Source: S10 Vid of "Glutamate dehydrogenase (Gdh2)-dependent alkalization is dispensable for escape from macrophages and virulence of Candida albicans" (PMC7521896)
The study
The authors ask whether the ammonia that C. albicans releases when it breaks down amino acids, and the mitochondrial enzyme Gdh2, affect pH around the fungus, its growth as hyphae and its survival inside mouse macrophages. They compare wildtype with gdh2-/- mutant fungus.

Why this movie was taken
It is part of the phagosome pH measurements, here with a higher fungal dose than the standard 3:1. Wildtype C. albicans (PLC005), labelled with the pH-sensitive dye pHrodo Red and coated with anti-Candida antibody, is added to RAW264.7 mouse macrophages at six fungal cells per macrophage, in HBSS buffer (pH 7.4) at 37°C. Grey is DIC (transmitted light). Colour is pHrodo intensity on a rainbow scale (blue appears to be low, red to white high); the dye is brighter at lower pH. Only the fungus was labelled. Single panel, 20X, 124 frames about 2 min apart, clock printed from 0 to 253 min. Scale bar 50 µm.

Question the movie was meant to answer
With many fungal cells per macrophage, does the pHrodo signal of the fungal cells change over time, and if so where, when and by how much?

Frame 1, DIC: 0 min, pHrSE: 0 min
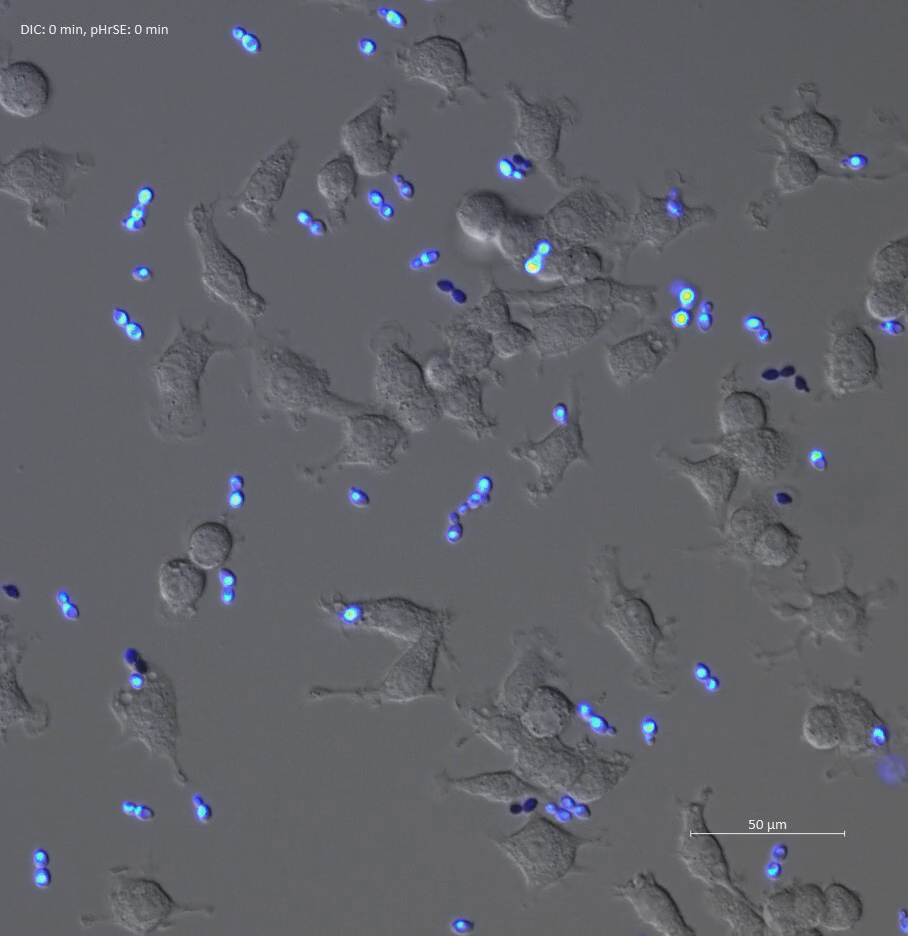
The system is an encounter between RAW264.7 macrophages and C. albicans yeast at a high dose. The antibody coat should engage Fc receptors on the macrophages, which draw the membrane around each yeast and seal it into a phagosome. In macrophages generally, proton pumps (V-ATPase) and fusion with lysosomes then acidify that compartment, which would brighten pHrodo on the fungal surface. The fungus could push back by releasing ammonia from amino acids, partly through Gdh2, or by growing as hyphae that stretch the phagosome. Wall made after labelling should carry little dye, so hyphae may appear mainly in DIC.

At time zero uptake has barely begun. The fungi are ovoid yeasts, many in mother-bud pairs or short chains, with no hyphae, and most lie free between macrophages in buffer at pH 7.4, with low to moderate signal. Some touch macrophage edges, and a few overlap cell bodies, such as a moderate yeast near the tip of an elongated macrophage; those may be captured already, but one image cannot separate inside from on top. Signal already differs greatly among yeasts: some pairs are nearly dark, while two yeasts just outside a macrophage are already high without visible capture, probably from uneven labelling. Each yeast's change from its own baseline is therefore more informative than absolute brightness, with uningested neighbours as controls.

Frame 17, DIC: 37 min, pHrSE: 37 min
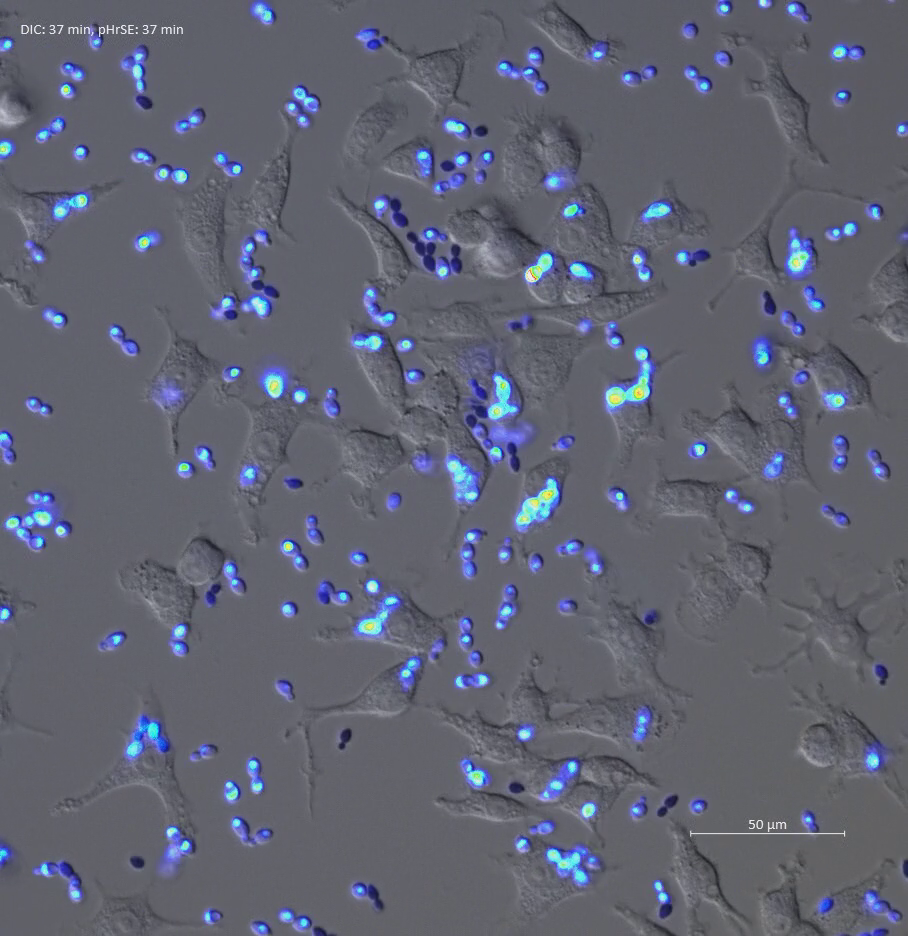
The macrophages are now capturing yeasts in groups, and some of the phagosomes are probably acidifying. The clearest early rise is in a single yeast: the one near the tip of the elongated macrophage moves onto the cell body and its core climbs from mid to high by about 6 min, then holds. No other yeast lies over it at that time, so acidification is a good reading, although orientation could help. In the centre, one macrophage holds a short chain at 15 min and by 27 min has packed several yeasts into a compact cluster with high pHrodo signal. Part of that brightness may predate capture, because a chain at the same macrophage's edge already had mid signal at 6 min. Likewise, the pair that was high while free at time zero is on a macrophage by about 6 min. A second macrophage gathers a load comparable to the central one that stays dimmer, so signal does not simply follow capture.

Uningested yeasts remain mostly low to moderate, which argues against a general drift. The area covered by fungi grows about fourfold, roughly half of it by 15 min and the rest steadily afterwards. That is too fast for budding, so yeasts are probably still settling from suspension, and individual baselines are often unavailable. No clear hyphae are visible yet.

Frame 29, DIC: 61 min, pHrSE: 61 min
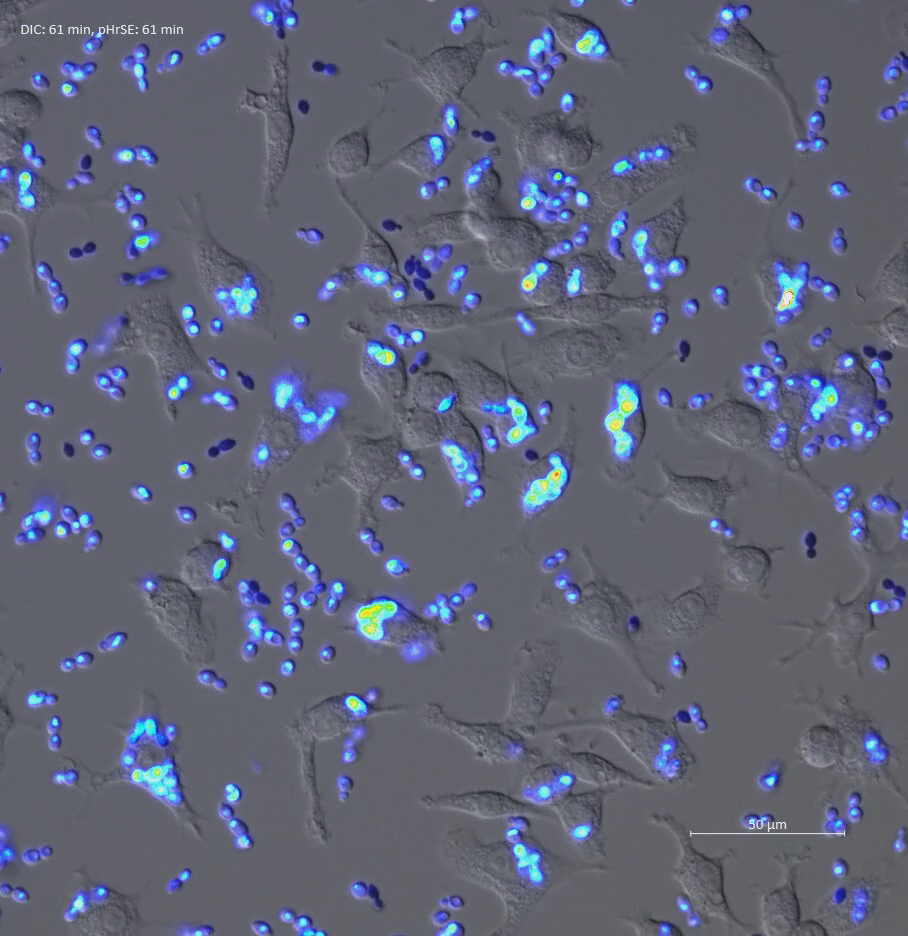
More macrophages are now filling phagosomes with yeast, and several loads brighten after capture, as expected if those compartments are acidifying. Left of centre below, one macrophage gathers scattered yeasts around the bright yeast it already held: they form a mid-signal cluster by about 53 min and reach high signal at about 59 to 61 min. Closer packing probably adds to that rise. Near the right edge, another macrophage's load behaves differently: its yeasts fan out while one spot climbs from high at about 41 min to the top of the scale by about 55 min and stays there. General compaction therefore does not explain that rise, although overlap within the spot might.

The central cluster that was bright by 27 min stays high, so there is no sign yet of sustained neutralisation there. One very bright yeast on a rounded macrophage dims modestly at about 53 min; local pH, focus or rotation could explain it. Free yeasts remain mostly low.

Uptake is uneven: a right-hand macrophage is crowded by mostly dim yeasts, probably bound but not yet enclosed, while some neighbours remain nearly empty. I see no clear hyphae, so any fungal expansion of phagosomes is not yet evident.

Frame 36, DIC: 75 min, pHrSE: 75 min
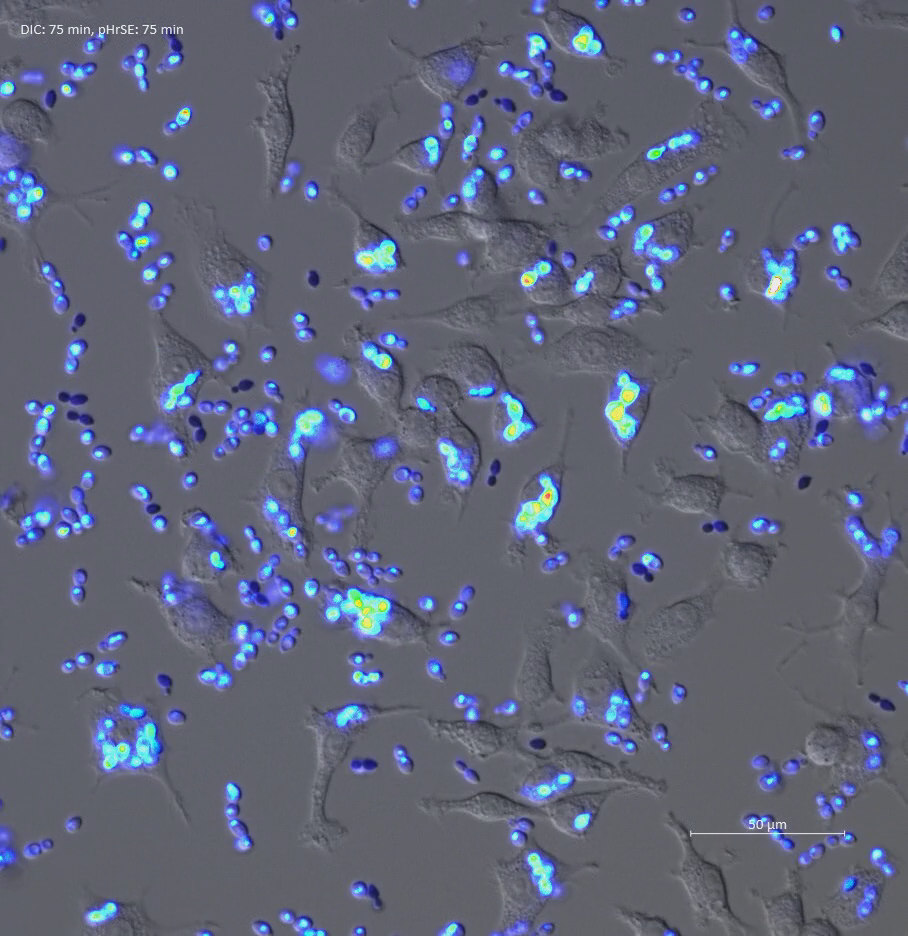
The macrophages are still enclosing new yeasts, and one gives the clearest capture sequence so far. Just above the central group, a macrophage has mostly low-signal yeasts strung along its edge at 61 min. It draws them into a tight cluster by about 65 min, and by 69 min the cluster has reached mid-to-high signal, which it then holds. A rise within minutes of gathering fits sealing and proton pumping, though stacking probably contributes. A neighbour's load also brightens, but it sharpens into focus at the same time, so it is weaker evidence.

On the right, the macrophages crowded by dim yeasts now hold smaller, brighter groups, suggesting that some bound yeasts were taken in. The older central clusters stay high, so sustained neutralisation is still not evident.

Free yeasts, still arriving, remain mostly low, but an occasional apparently uningested yeast is bright, so high signal alone does not prove an acidic phagosome. The fungi still look like yeasts and budding chains, without clear hyphae.

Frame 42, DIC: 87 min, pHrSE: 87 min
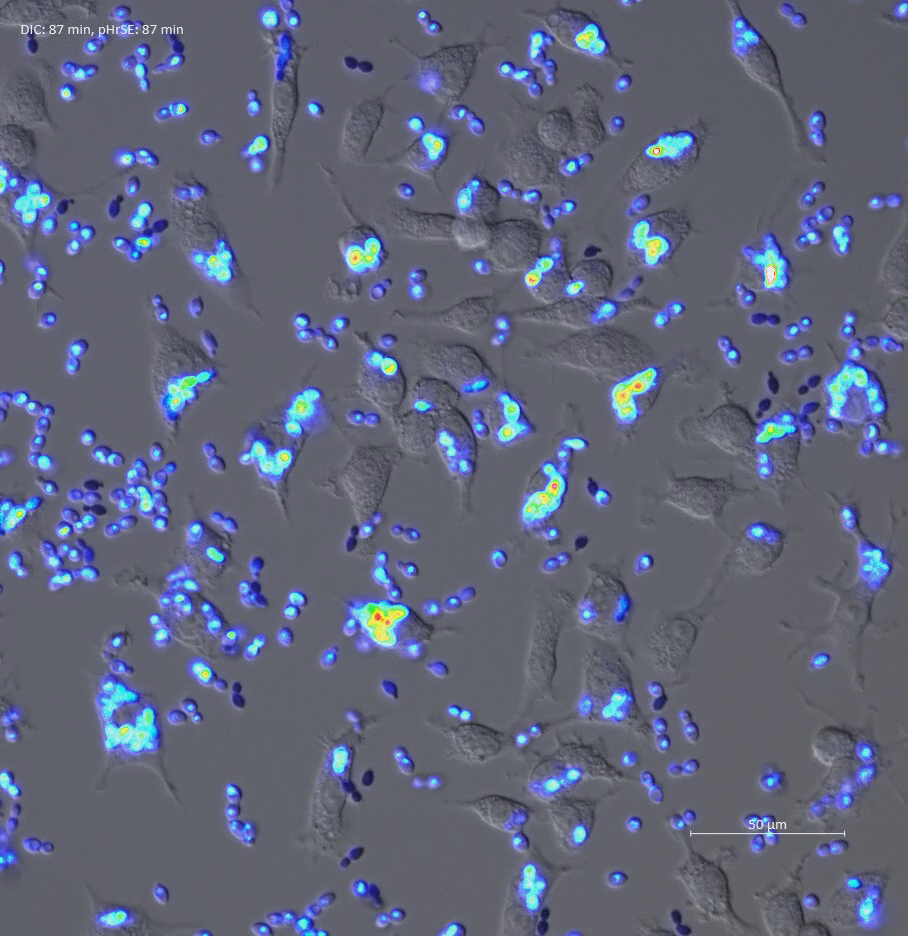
The macrophages are now consolidating their loads as well as adding to them, and the mature clusters still look acidic. In the upper right, an elongated macrophage holding yeasts in a row shortens and pulls them into a compact group between about 79 and 83 min, as its brightest yeast reaches the top of the scale. Such gathering probably reflects transport of phagosomes toward the cell centre, where they meet lysosomes. The large cluster below and left of centre also tightens and climbs, so closer stacking may explain part of both rises.

Some yeasts respond soon after joining. Nearly dark yeasts attach to a left-hand macrophage's bright group by about 81 min and are still dark at 83 min; by 85 to 87 min the same place holds low but clearly visible signal. That fits early acidification and argues that a dark yeast is not always just poorly labelled. The dimmer central load, by contrast, stays moderate, and another left-hand macrophage becomes studded with low-signal yeasts, probably bound but not yet in acidified phagosomes.

A free chain low on the left stays low, again arguing against drift. I see no sustained dimming of the older clusters and no clear hyphae.

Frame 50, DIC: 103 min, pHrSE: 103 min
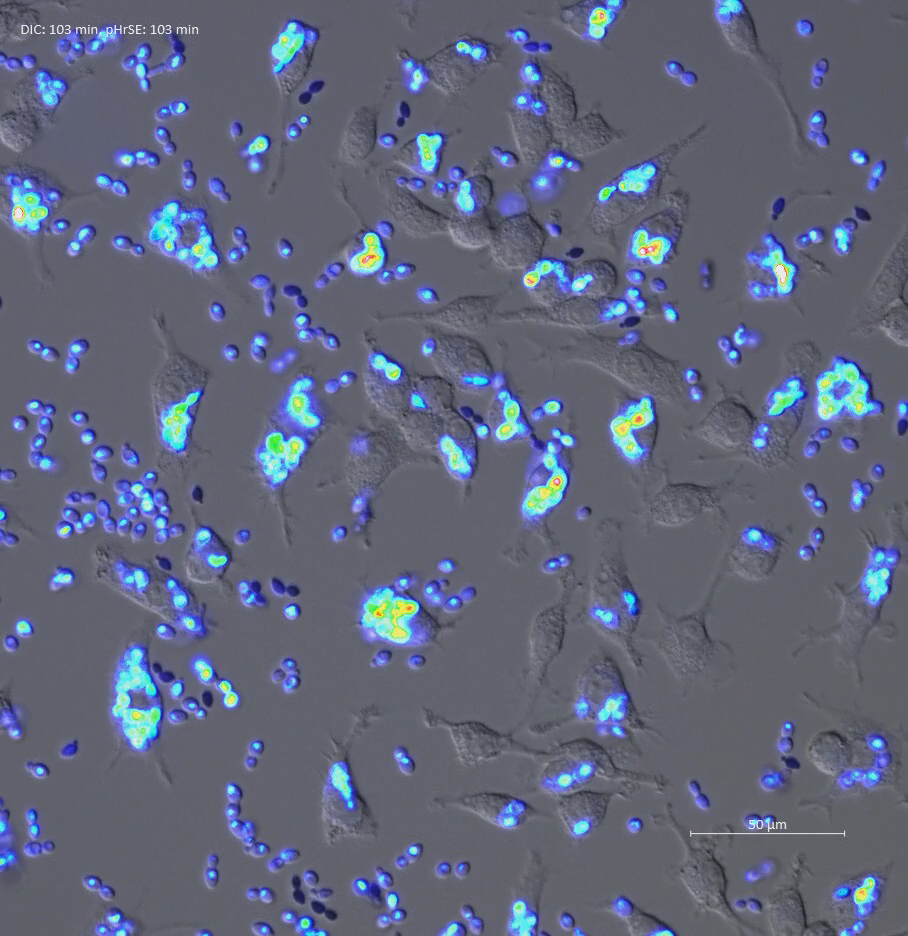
The macrophages are still loading phagosomes, and two captures now show yeasts brightening in place. Near the top left, an elongated macrophage holds a short row of yeasts that is uniformly low at 87 min, low-to-mid at about 93 to 95 min and mid-to-high by 101 to 103 min. The row keeps its line through most of this, so acidification explains the rise better than stacking, although other yeasts gather beside it. The recently captured dark yeasts on the left-hand macrophage also keep rising, to low-to-mid by about 91 min and beyond by 97 min.

Heavily fed macrophages pack yeasts around a clear centre, probably the nucleus. The right-hand ring tightens and rises to mid-to-high signal, and one in the upper left gathers a similar ring by 103 min. Left of centre, a lower group brightens by about 93 min, then holds.

The upper-right peak of 87 min dims by about 95 min as its macrophage re-elongates and the brightest spot resolves into a separate yeast and bud, so unstacking could explain this as well as a pH rise. Most older clusters remain high.

The studded macrophage now carries fewer yeasts. Free yeasts mostly stay low. One free cell at top left has lengthened a narrow, weakly labelled projection, probably an early germ tube or elongated bud.

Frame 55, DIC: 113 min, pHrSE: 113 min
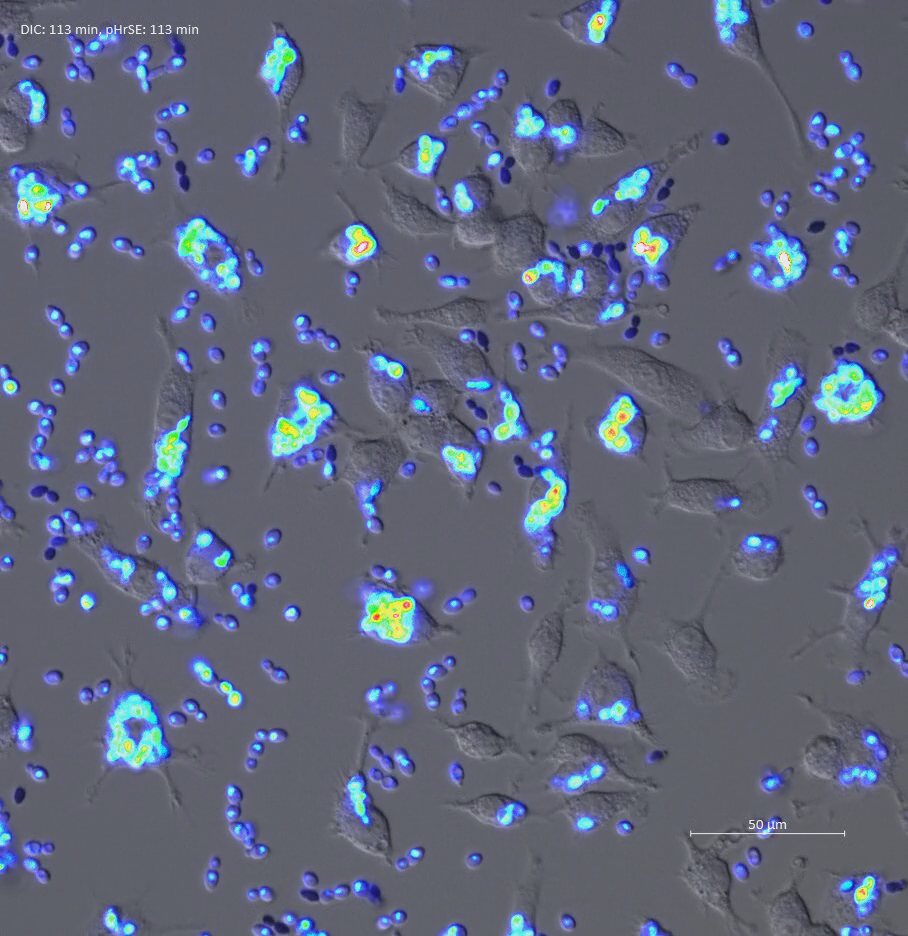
The macrophages are still recruiting yeasts, and one shows how much load geometry affects the signal. Left of centre, its two groups spread, gather at about 107 min, loosen at 109 min and repack by 111 min, ending more compact and brighter. Such quick reversals suggest that stacking and focus contribute, whatever the underlying acidification.

Just to its left, an elongated macrophage extends toward a pile of free yeasts and gains several along its lower end. They remain dimmer than its older load, as expected for bound or newly enclosed fungi. The pile thins sharply, but many yeasts probably just drifted away.

Near the top, another macrophage gathers edge yeasts into a mid-signal cluster. Near the right edge, one yeast in a spread-out load becomes very bright within about 4 min and stays so, which stacking explains less easily, although focus or rearrangement remains possible.

Most mature loads stay high, so broad neutralisation is not evident. A bright, apparently free chain at lower left also persists, so high signal still does not prove acidity. The weakly labelled projection at top left persists, but long hyphae have not appeared.

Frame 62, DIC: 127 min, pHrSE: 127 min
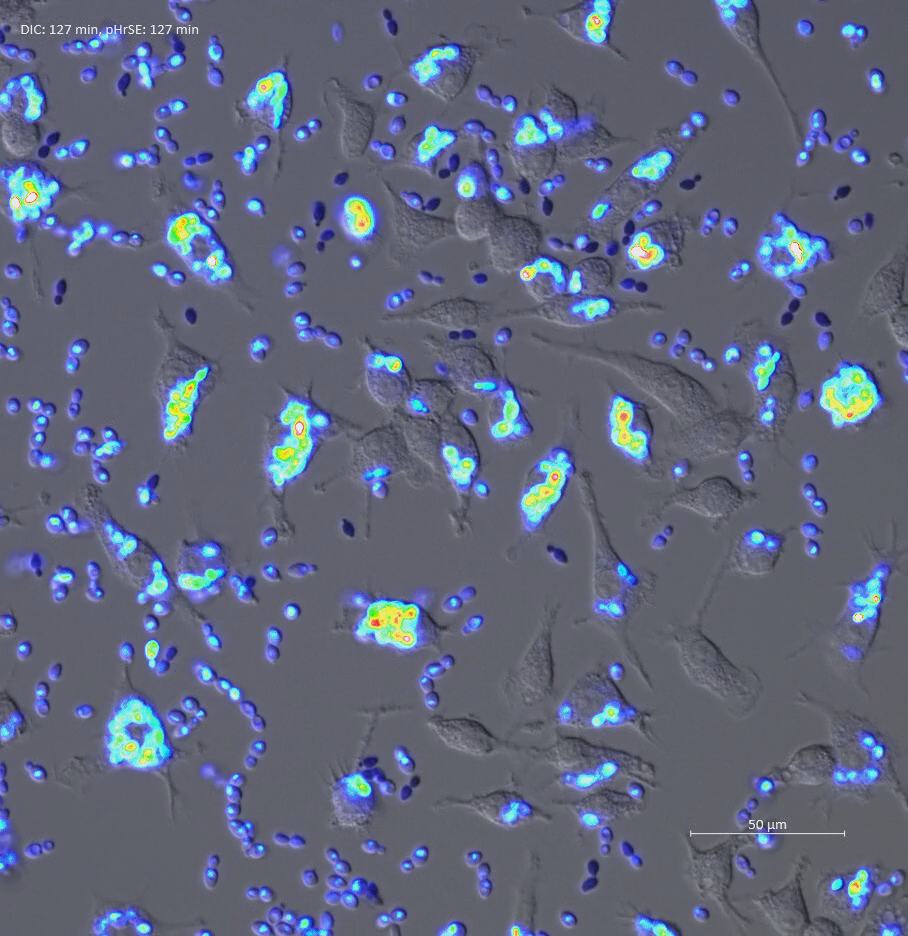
The macrophages are now pulling in after feeding, and several loads brighten as they do. On the left, the elongated macrophage that had reached toward the free pile withdraws its lower end between about 115 and 121 min. Its load packs together, rises from mid to high signal, and stays there. The dim yeasts at that end were probably partly drawn in and partly shed. Continued acidification fits, with closer stacking contributing.

Its neighbour's load stretches out rather than tightening, yet one spot reaches the top of the scale by about 123 min and persists, so overall compaction alone does not explain the rise; local overlap might. The ring-shaped load near the right edge also climbs. A small macrophage at left gathers more yeasts into a mid-signal crescent.

One compact upper-central load loses its brightest spot by 125 min as it changes shape; reorientation is as plausible as neutralisation. The bright free chain is gone from its place by 127 min, probably displaced by a dimmer one. Most older loads stay high. Short dye-poor projections now also show on a few free fungi at the bottom, probably early germ tubes or elongated buds.

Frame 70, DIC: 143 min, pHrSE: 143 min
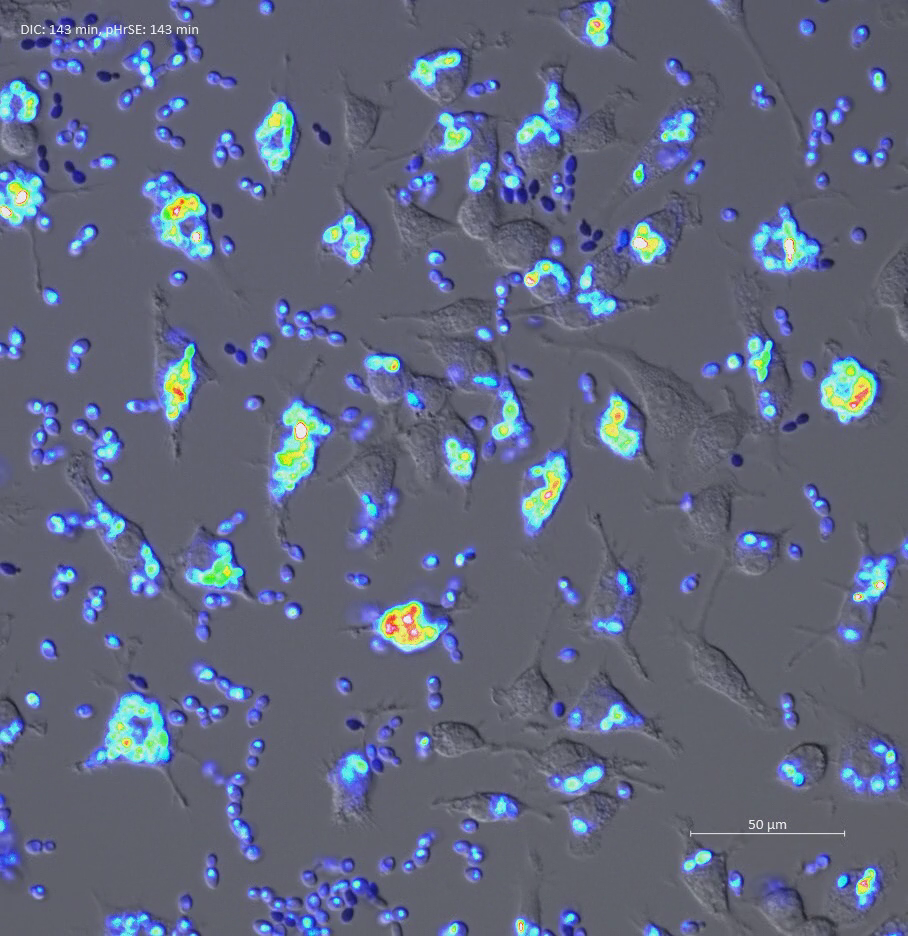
The macrophages are mostly redistributing loads they already hold, but one new capture gives a clean rise. At lower right, a single mother-bud pair reaches a macrophage at about 131 min, lies on it at low signal until 141 min, then turns uniformly mid by 143 min. Its two cells stay side by side and separately visible, so stacking cannot explain this; phagosome acidification can, although focus could sharpen the step.

Up and left of centre, a rounded macrophage shows the effect of shape instead. It keeps a compact, high load until about 135 min, then flattens and extends processes, and by 141 min its load has separated into distinct yeasts, mostly mid with a few high cores. The fungi cover more area as the peak falls, so unstacking probably explains much of it, though a pH rise cannot be excluded.

The opposite occurs below and left of centre, where a large load tightens and reaches the top of the scale by about 133 min. The small macrophage's crescent becomes a brighter cluster, which fits continued acidification plus closer packing.

Most free yeasts stay low, and broad neutralisation is not evident. A few free fungi keep short dye-poor projections.

